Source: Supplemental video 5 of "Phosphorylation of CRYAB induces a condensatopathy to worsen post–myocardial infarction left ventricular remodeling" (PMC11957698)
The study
The authors ask how phosphorylation of CRYAB at serine 59 affects its behaviour in cells and in the heart after myocardial infarction, using human heart tissue, mice and cultured cells.

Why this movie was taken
It belongs to the optoDroplet (optoIDR) tests of CRYAB and its separate parts. A protein or fragment is fused to mCherry (red, shows where the fusion protein is) and to Cry2, a plant protein that responds to blue light. The constructs are expressed in live HEK293A cells, imaged on a confocal microscope 24 h after transfection, with a 488 nm laser to activate Cry2 and a 561 nm laser to see mCherry. From the order in the text, this movie should show one separate CRYAB part (N-terminus, C-terminus or α-crystallin domain), perhaps the C-terminus; which one is unsure. Single panel. The paper compares 0 and 300 s of blue light; the frame interval is not given. Scale bar 10 µm.

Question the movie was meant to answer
Does the distribution of the red fusion protein in the cell change during blue-light exposure, and if so, how and when?

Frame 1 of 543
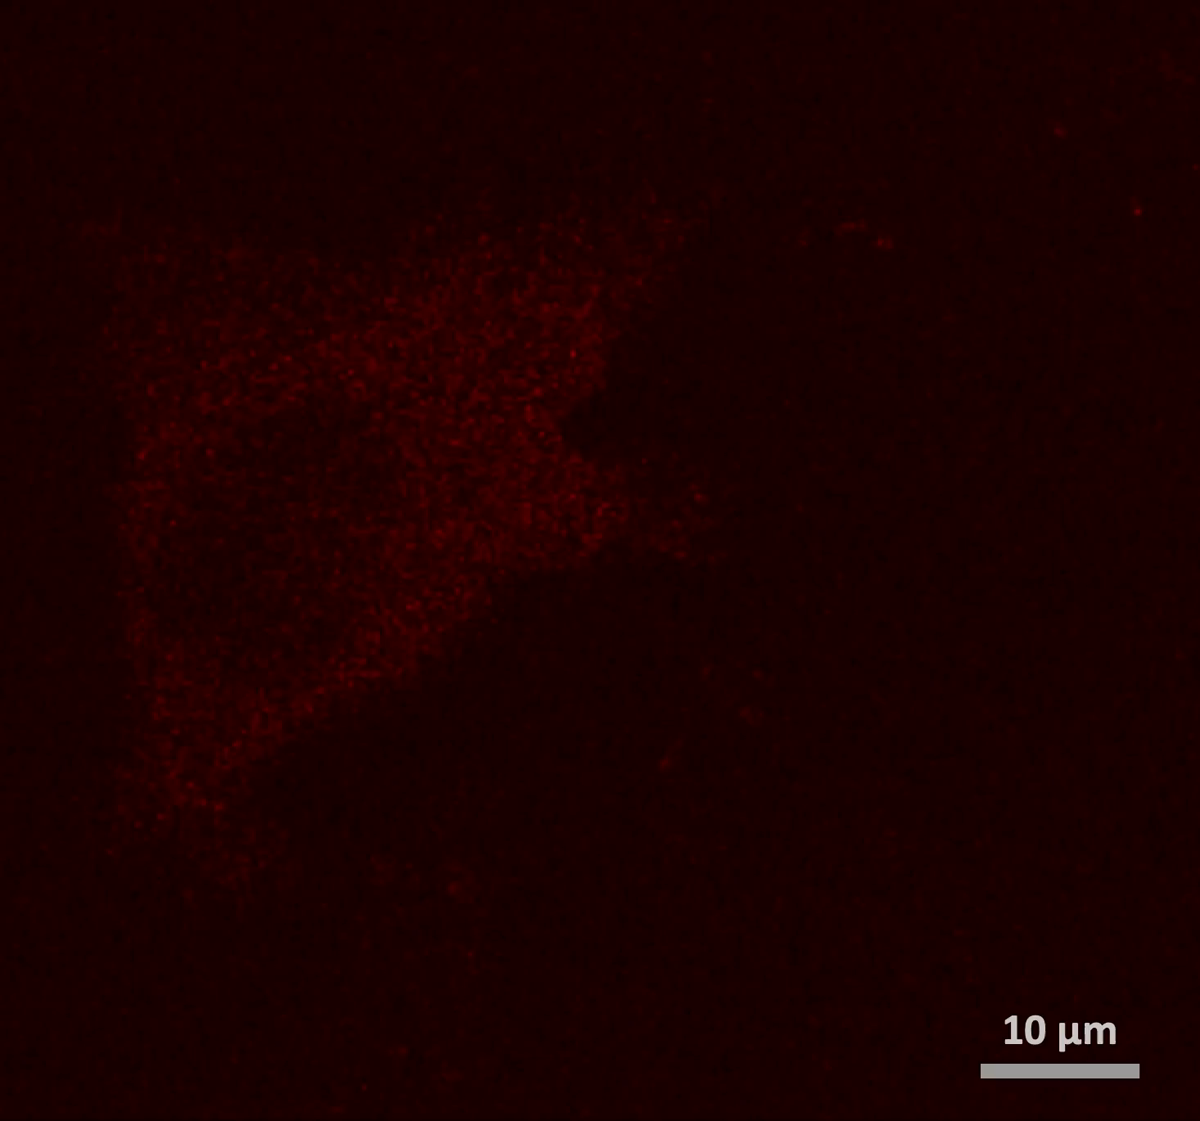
A single transfected HEK293A cell carries a CRYAB fragment fused to mCherry and Cry2, and for now it holds this protein dispersed through the cytoplasm. CRYAB is a small heat-shock protein that binds unfolding clients and keeps them soluble. Its α-crystallin domain forms dimers, and its flexible N-terminus, which contains serine 59, and its C-terminal tail help link these into large, exchanging oligomers. Which part is expressed here is uncertain.

In other optoDroplet work, blue light excites the flavin in Cry2, and Cry2 molecules self-associate within seconds to minutes. This raises the local valence of the attached fragment. If the fragment adds enough weak self-attraction, and its concentration is high enough, the protein condenses into droplets; otherwise it stays dispersed. The experiment therefore asks whether this one part can drive condensation.

At the start, mCherry fills the angular, spread cell body and its extensions without distinct droplets; the fine grain is probably detector noise at low signal. A broad, dimmer interior region is probably the nucleus, suggesting that the fusion is more abundant in the cytoplasm, though cell thickness could contribute. The weak signal suggests modest expression, which matters because a low concentration could itself prevent condensation.

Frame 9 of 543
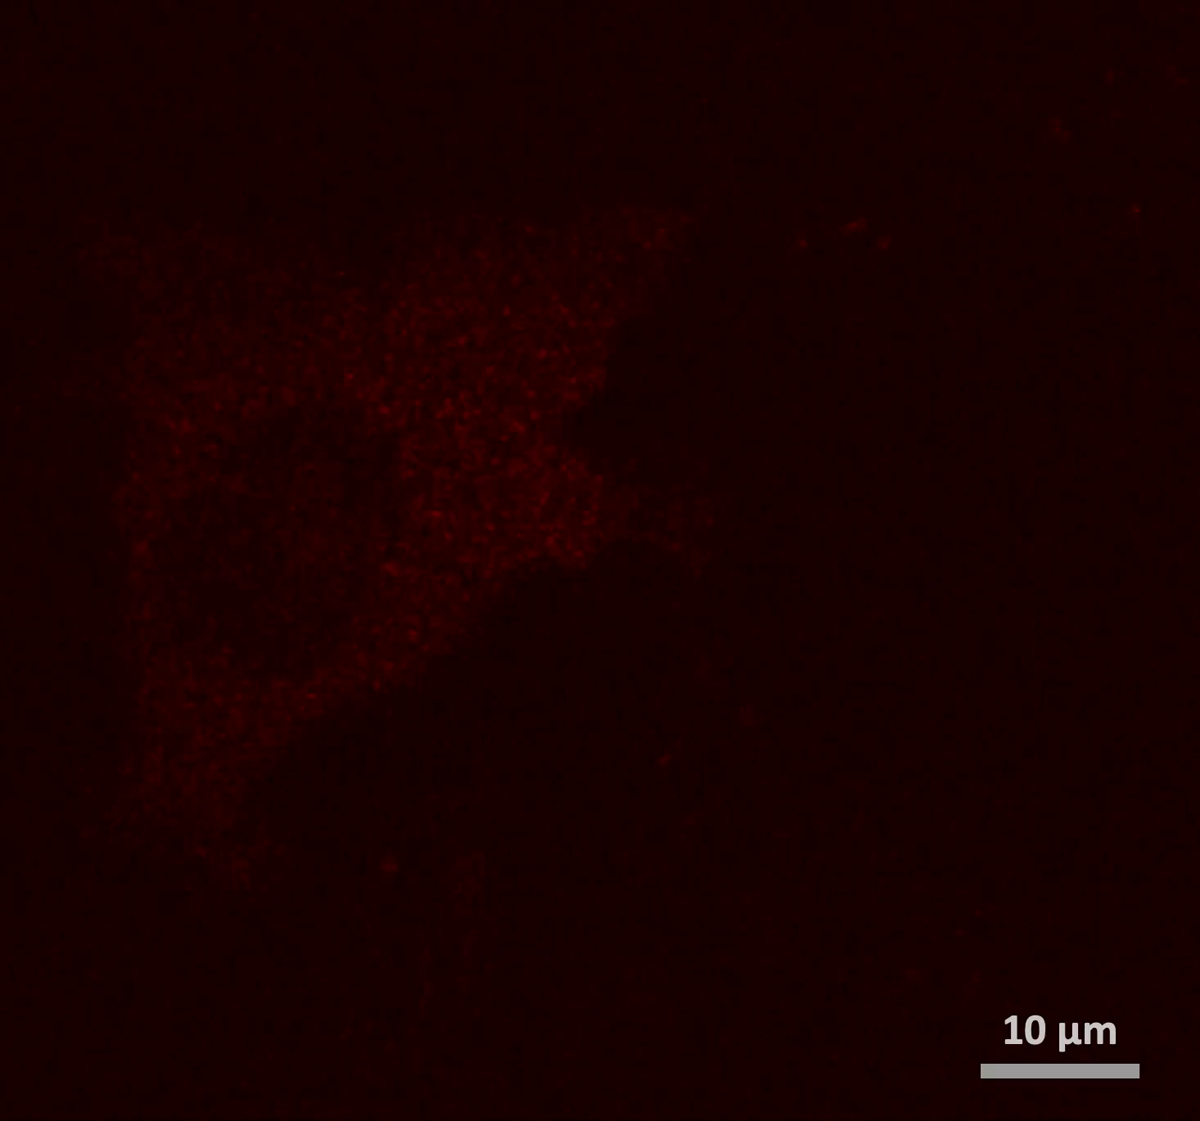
The CRYAB fragment remains dispersed in the cytoplasm, with no sign of condensation into droplets. The fine grain has rearranged, but no speck has grown or rounded up at the expense of the protein around it, so the new pattern gives no evidence of clustering. If Cry2 has begun to self-associate, its assemblies are too small or too few to resolve.

The cell now shows a clearer oval interior, about 13 by 19 µm, with roughly a third of the cytoplasmic signal in this plane. This fits the earlier reading of a nucleus holding less fusion protein than the cytoplasm. mCherry has also dimmed by about a fifth, in one step after several frames that repeat a single scan. Nucleus and cytoplasm lose the same proportion, so the fusion has not been exported from one to the other. The field outside the cell darkens slightly too, and most other recordings checked from this study also dim after their opening scan, so the step probably reflects image acquisition or a fast loss of mCherry fluorescence as imaging begins. Nor does the lost signal reappear in bright puncta, as recruitment into droplets would predict.

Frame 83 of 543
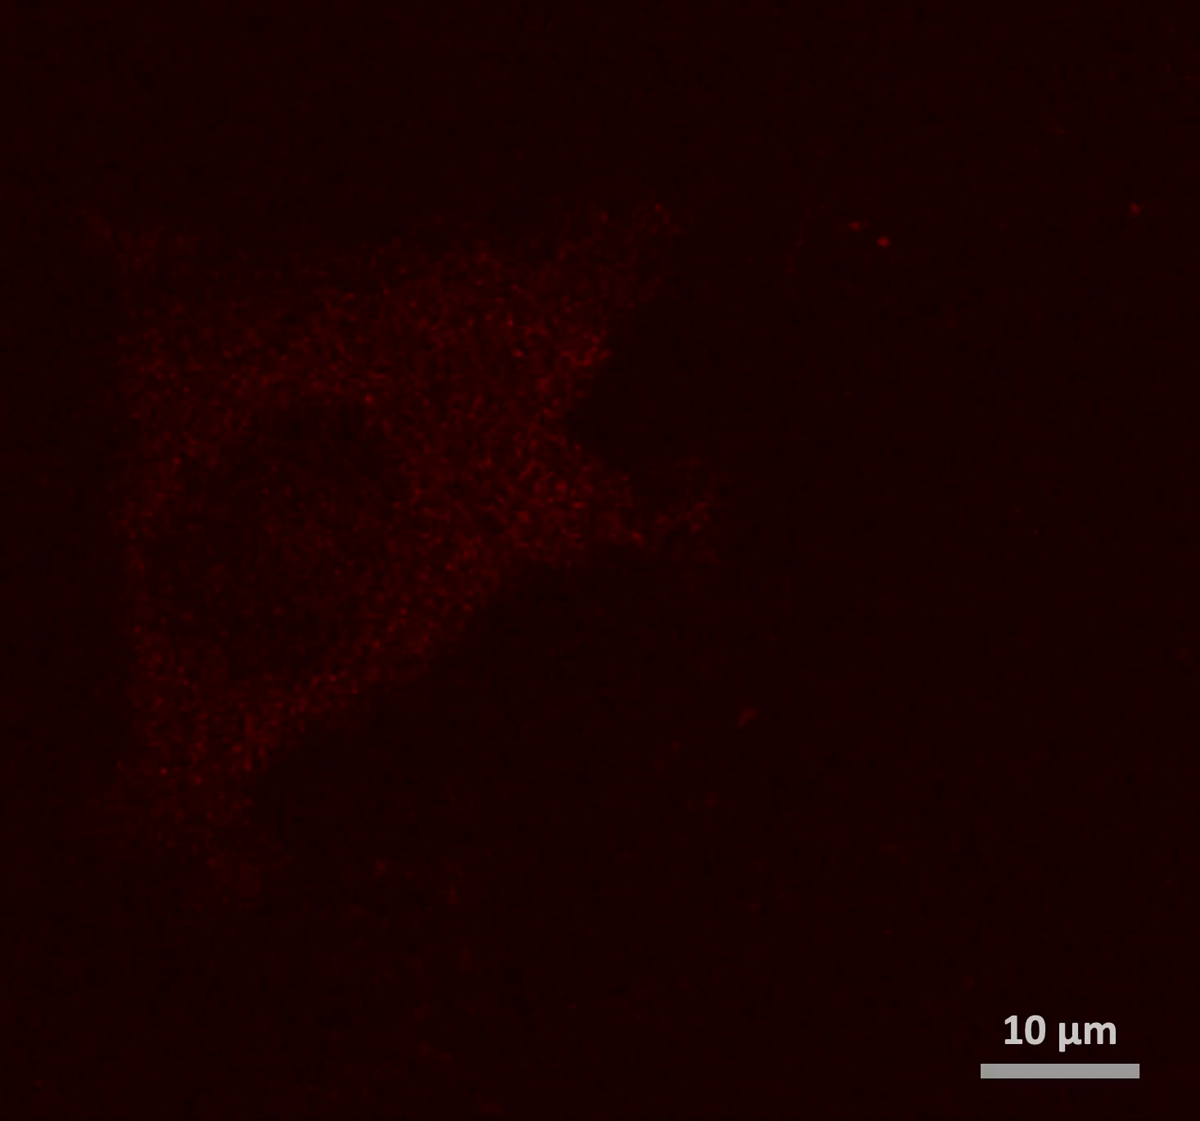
The cell still keeps the CRYAB fragment dispersed through its cytoplasm, so blue light has not yet driven visible condensation. Grains in the cytoplasm brighten briefly, for instance near the short projection, but none persists, grows or draws down the protein around it. By contrast, a few tiny specks outside the cell body, present since early in the movie and so not evidence of a light response, stay in place from scan to scan. A stable, bright cluster in the cytoplasm should therefore be detectable, although small or mobile oligomers would be missed.

The nucleus remains dimmer than the cytoplasm throughout, which supports genuine partial exclusion of the fusion. mCherry shows no further clear loss, so steady bleaching probably contributes little. If the movie spans 300 s evenly, this is roughly 45 s into exposure, when strongly self-attracting domains in other optoDroplet work often already form droplets. Weak self-attraction or low expression could explain their absence here.

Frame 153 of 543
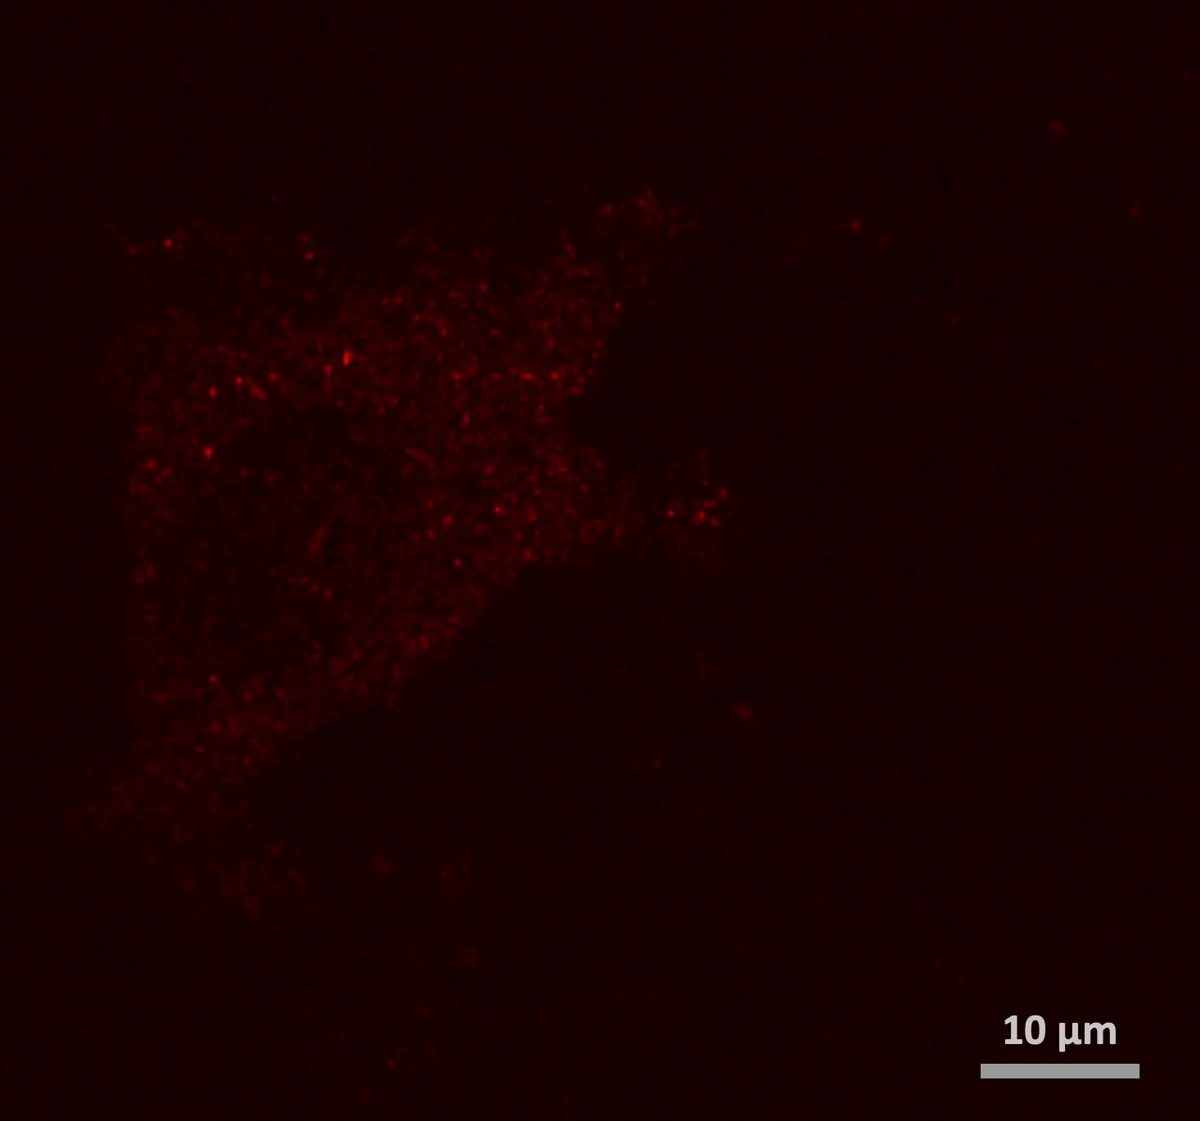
The cell has begun to gather the CRYAB fragment into small clusters, the first change beyond the earlier flicker. The cytoplasm coarsens gradually from about frame 110, and the first lasting bright puncta stand out between frames 127 and 141, in the cytoplasm around the nucleus and in the short projection. About 20 are now clear, each near half a micrometre or less. mCherry between them looks patchier, while its typical level has barely fallen, so the clusters still hold only a small share of the protein. The specks outside the cell have not brightened, so higher gain is unlikely, though a focal shift may contribute.

Light-activated Cry2 has probably built up oligomers that now cross the detection limit. The lag, roughly 70 s if the movie spans 300 s evenly, would fit slow assembly at low expression, since CRY2 clustering depends on concentration in other cells [PMC5482817], but one cell cannot show that expression sets the delay. Individual puncta cannot be followed reliably, so they are probably mobile, and liquid behaviour is unproven. In other cell lines mCherry-Cry2 without a partner stays largely diffuse [PMC5482817, PMC13604679], which hints that the fragment helps, but Cry2's own share remains open here.

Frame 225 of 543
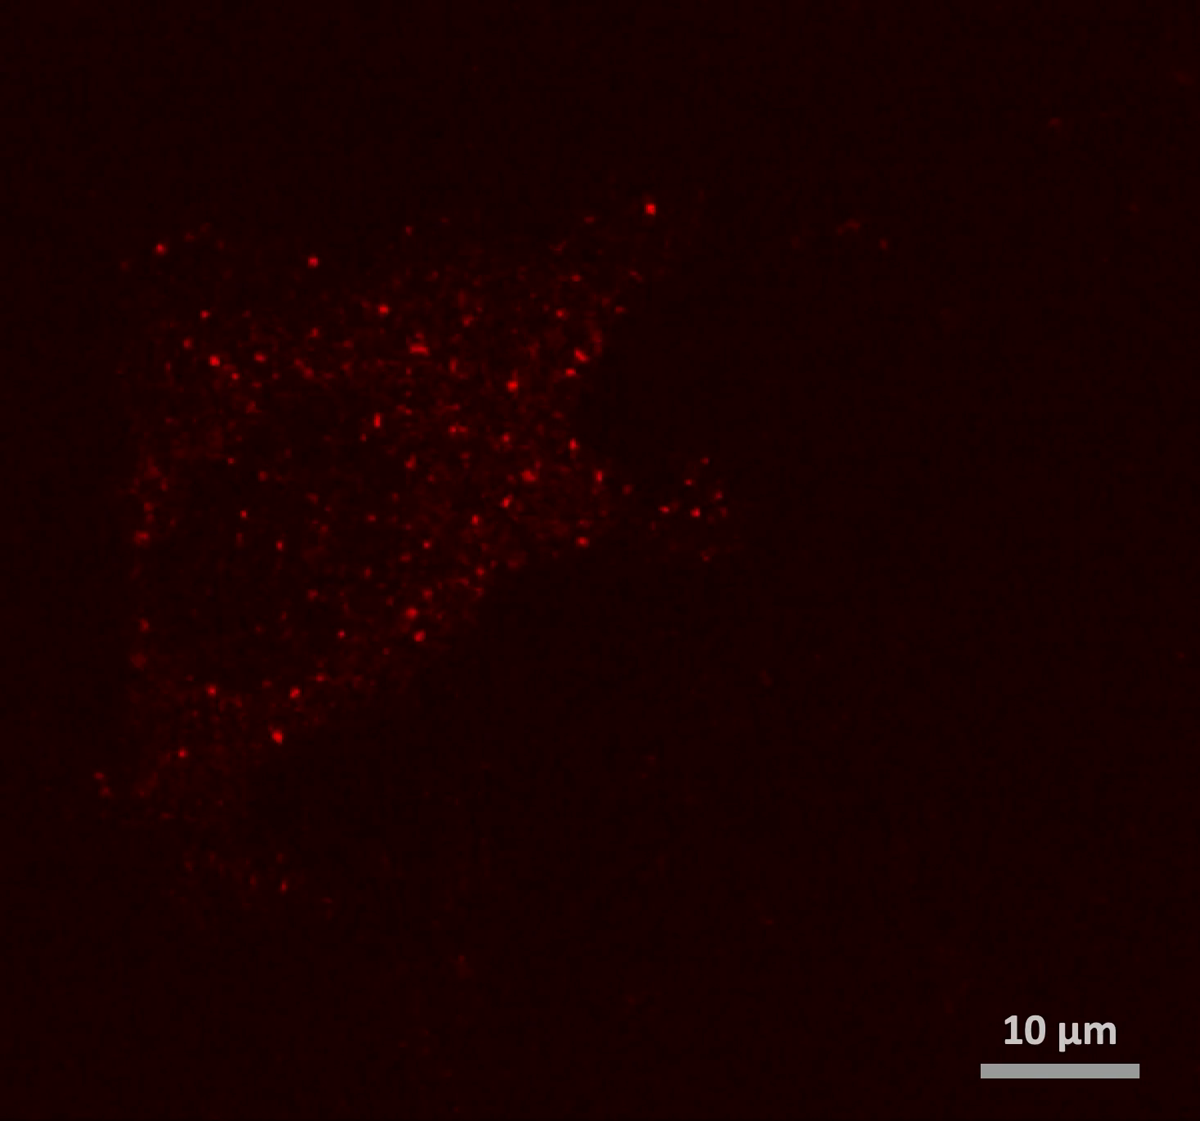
The cell has moved from first nucleation to widespread clustering. About 60 bright puncta, mostly 0.4 to 0.6 µm across and so near the resolution limit, now fill the cytoplasm. Between them, dispersed mCherry has fallen by about a fifth since frame 153, while the cytoplasm's average signal stays nearly the same. The protein has therefore been redistributed rather than bleached, most simply because light-activated Cry2 is recruiting dispersed fragment into growing assemblies. The change builds gradually, most clearly from about frame 189. At the tip of the upper extension, a diffuse patch gives way to one spot that stays in place and brightens while its surroundings fade, the best sign yet of local draw-down. Gain across the whole cell makes a focal shift an unlikely cause.

Puncta in the cell body change position between scans, whereas those in the extensions largely stay near the same sites, probably because thin cytoplasm confines them. Growth could come from monomer addition or from collisions, but no fusion can be traced. A few small puncta also lie over the nucleus; they could be inside it or in cytoplasm above or below.

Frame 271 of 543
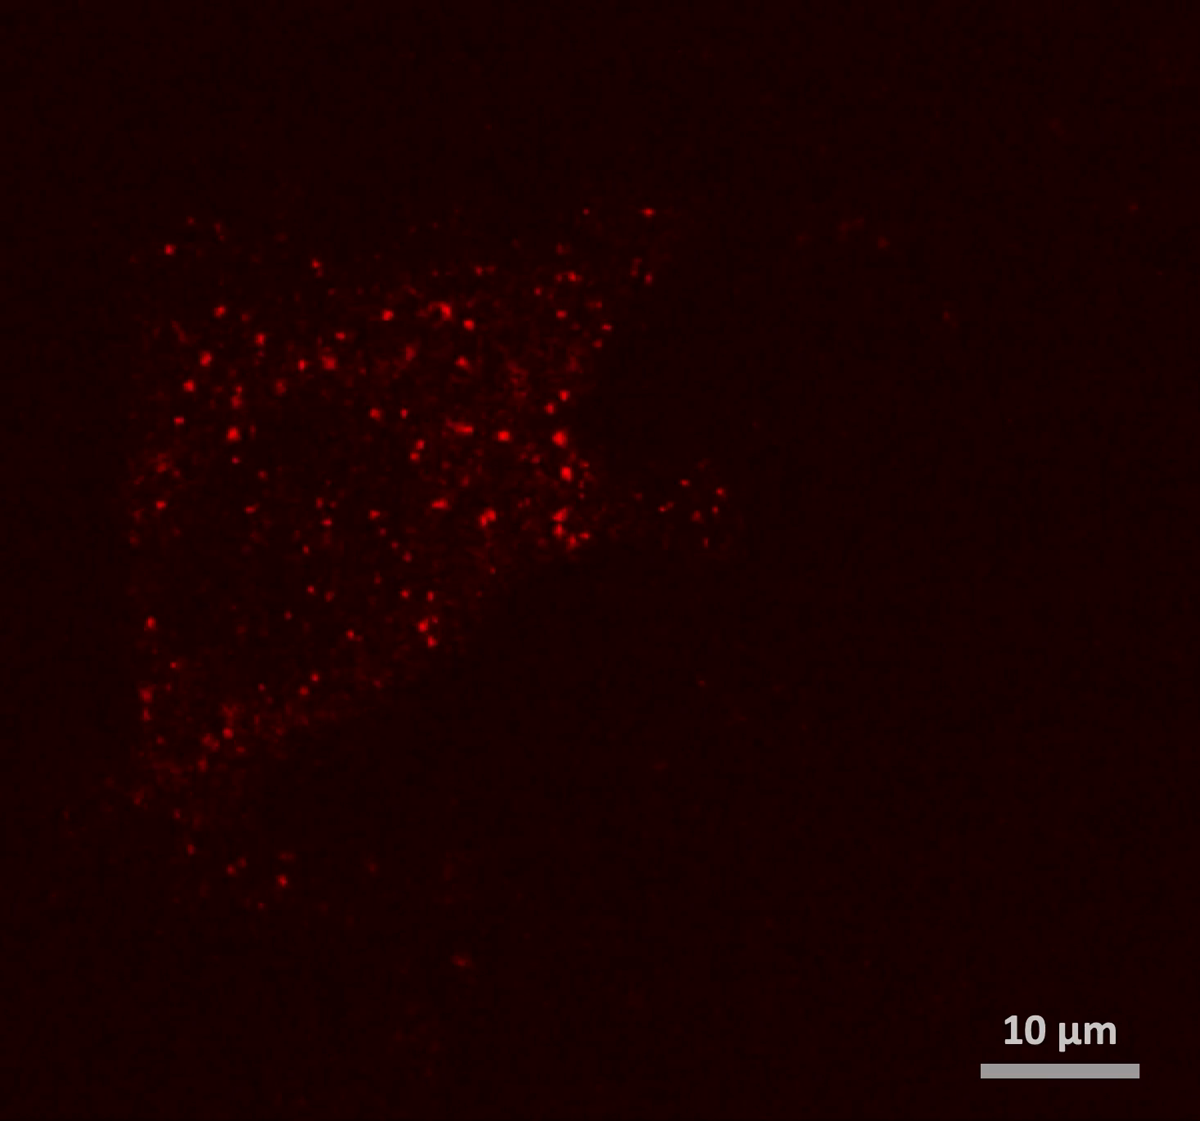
The cell is still adding CRYAB assemblies while enlarging those it has: bright puncta rise from about 60 to about 80, and many are brighter, especially in the thicker cytoplasm between the nucleus and the short projection. Dispersed mCherry between them thins only slightly. Continued recruitment driven by photoactivated Cry2 probably explains most of this, because coarsening by merger alone would reduce the number of puncta.

Several puncta in the cell body can now be followed. One beside the nucleus, another near the cell margin and a few toward the projection stay within about a micrometre from frame 248 to 271. This qualifies the earlier impression of general mobility; larger assemblies should diffuse more slowly, and some may be tethered or crowded. One neighbouring pair stays in contact over several scans without clearly rounding into a single body. Rapid liquid fusion is therefore not shown, although the pair is near the resolution limit and could lie at different depths.

The upper-extension spot has dimmed, so growth is not uniform; a small axial movement or partial loss could explain it. The nucleus still contains, or is overlain by, fewer and smaller puncta.

